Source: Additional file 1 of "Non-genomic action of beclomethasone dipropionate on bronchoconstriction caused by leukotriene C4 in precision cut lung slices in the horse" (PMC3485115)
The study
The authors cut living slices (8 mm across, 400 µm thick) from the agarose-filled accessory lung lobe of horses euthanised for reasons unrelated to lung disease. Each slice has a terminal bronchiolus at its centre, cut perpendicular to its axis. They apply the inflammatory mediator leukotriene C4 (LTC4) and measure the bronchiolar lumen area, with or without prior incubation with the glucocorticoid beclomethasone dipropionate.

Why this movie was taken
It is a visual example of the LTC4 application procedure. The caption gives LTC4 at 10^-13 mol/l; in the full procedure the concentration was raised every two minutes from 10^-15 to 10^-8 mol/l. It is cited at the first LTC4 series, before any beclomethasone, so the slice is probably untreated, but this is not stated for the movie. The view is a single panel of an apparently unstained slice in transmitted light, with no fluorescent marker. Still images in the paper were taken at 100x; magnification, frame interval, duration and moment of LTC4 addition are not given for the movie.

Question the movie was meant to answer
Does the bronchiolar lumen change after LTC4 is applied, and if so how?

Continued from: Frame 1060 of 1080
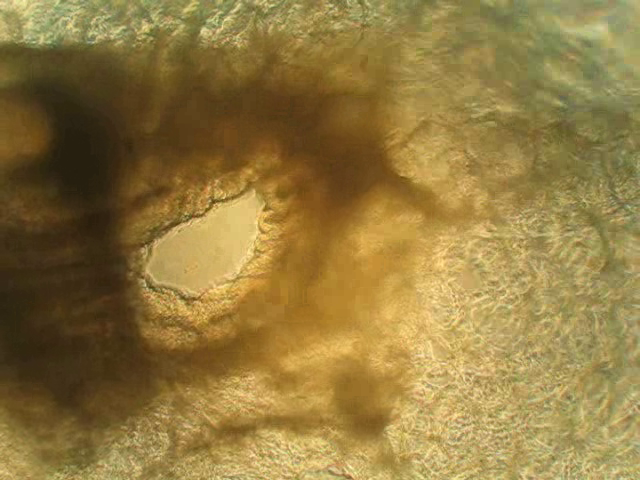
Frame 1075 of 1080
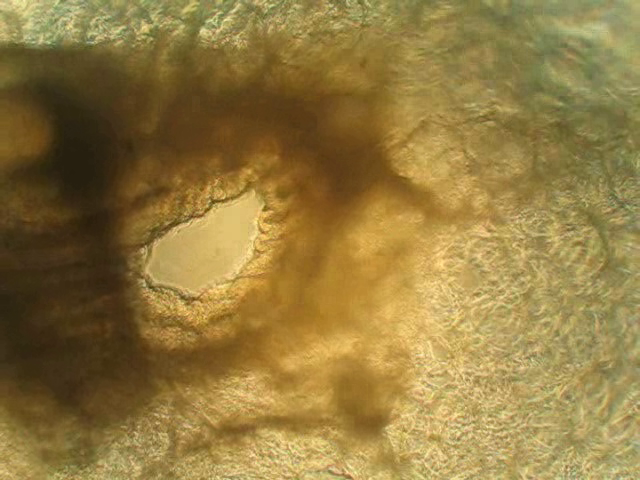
The bronchiole nears the end of the movie still constricted: the epithelium keeps the same outline and tight scallops, and the dense wall and adjoining parenchyma hold their places. Nothing changes visibly in this stretch, but over the 60 frames since frame 1015 the lumen has lost about three percent of its area. The muscle is therefore still shortening very slowly and is not yielding.

The absence of re-widening so near the end of the movie shows a sustained contraction, but not what sustains it. Continuing cysteinyl-leukotriene receptor drive and slowly cycling myosin bridges would probably look the same without washout or a receptor blocker, although continued shortening, and not merely holding, favours muscle that is still activated.

The far parenchyma varies only slightly in brightness and texture, with its septa in place, so the earlier brightening does not develop into a tissue response.

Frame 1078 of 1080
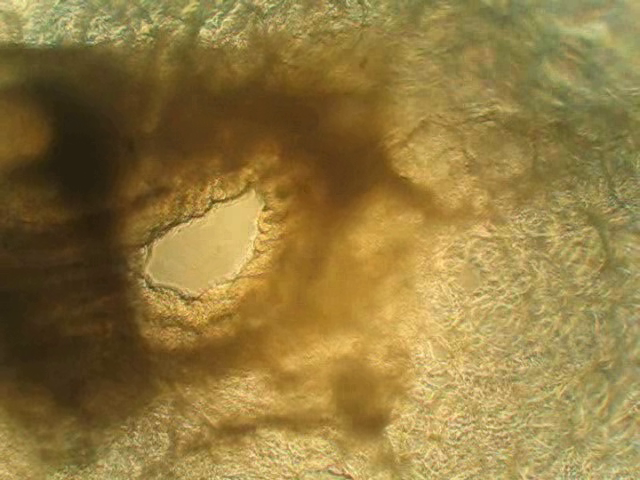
The bronchiole stays constricted, with no measurable change over these three frames: the epithelium keeps the same outline and tight scallops, and the dense wall and tethering parenchyma hold their places. The muscle is neither visibly shortening nor yielding in this time, so its tension nearly matches the load. The faint texture changes in the far parenchyma leave its septa where they were and are not a tissue response.

With only two frames left, the movie's answer is that the lumen narrows to just under a fifth of its resting area. The contraction starts within a few tens of frames of the probable addition, is fastest up to about frame 202, slows progressively after that and shows no relaxation. LTC4, acting directly or as LTD4 on muscle receptors, is the likely cause. The movie has no vehicle control, receptor blocker or washout, so it cannot exclude a mechanical trigger or show whether the contraction needs continuing receptor drive.

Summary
The bronchiole's calibre reflects smooth muscle force working against the folding lining and the parenchymal septa that tether the wall open. Up to frame 49 the ring was at rest, with lumen area constant to within a fraction of a percent while the loosely held slice turned slowly as one rigid piece. A jolt from frame 51, a shadow from about frame 57 and a whole-slice shift between frames 87 and 89 suggest that LTC4 was being added. At frame 106 the lumen was still its original size.

Narrowing began gradually between about frames 107 and 120. It ran at a nearly constant pace to about 68% of the resting area by frame 202, then slowed progressively: about 41% at frame 379, 30% at 550, 24% at 739 and 21% at 910. From frame 1015 to 1078 it crept from about 19.4% to 18.8% without any relaxation. The epithelium buckled into tight scallops, the surrounding wall drew in to about 63% of its starting diameter, and the tissue farther out to about 75%. Falling muscle force at short length and rising load probably explain the slowing. Sustained receptor drive or slowly cycling myosin bridges probably maintained the contraction.

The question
The movie clearly shows that the lumen narrows, to just under a fifth of its resting area, and only partly that LTC4 causes it. Compare frames 1 and 106 (wide) with 202, 379 and 739 (progressive narrowing) and 1039–1078 (smallest). Wall, lining and parenchyma converge on the airway, which the slice's turning, drift or refocusing cannot produce, so this is active muscle shortening.

The moment of addition is inferred, anywhere from about frame 51 to frame 89. Without a vehicle control, receptor blocker or washout, a mechanical trigger remains possible; slicing alone is thought able to provoke spontaneous contraction in mouse lung slices (PMC10279852). The later shadows over the far parenchyma (about frames 977–999 and 1017–1059) come without tissue displacement and do not show another dose. The frames also cannot verify the concentration.

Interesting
1. The ring closes unevenly. The short axis loses about 65% and the long axis about 45%, so a nearly round lumen becomes an oval about 1.8 times as long as broad. Muscle may be unevenly arranged, or tethering stiffer on one side; in a mouse lung slice, strain around a contracting airway varied strongly near vessels and other airways (PMC4989902). I am confident of the shape change, but not of its cause; tilt may contribute. Test: image in three dimensions, then stain smooth muscle actin and collagen in the same slice.

2. The slice turns about 2.5 degrees before any contraction and about 20 degrees more, in the same sense, as the airway narrows, while the airway travels toward the dense tissue beside it. Free drift, or one-sided anchoring that twists the slice as it contracts, could explain this. The dense tissue slides across the kymograph line, which accounts for much of the darkening there, but it also seems to darken in itself and to be squeezed along one direction, so compaction or contraction of a neighbouring vessel is possible. Confidence is high for the turning and low to moderate for compaction. Test: anchor the slice, track beads, measure its thickness, and label vessels.

3. The constriction is large for 10^-13 mol/l. Half-maximal LTC4 activation of the CysLT2 receptor is about 4x10^-9 mol/l (PMC12830604), and LTD4 half-maximally constricts sheep slices at about 2x10^-10 to 10^-8 mol/l (PMC4167544), over a thousand times higher. The muscle could be unusually sensitive, or other doses or stimuli may have contributed. Confidence is low. Test: single doses against vehicle, with montelukast or blocked LTC4-to-LTD4 conversion, then washout.

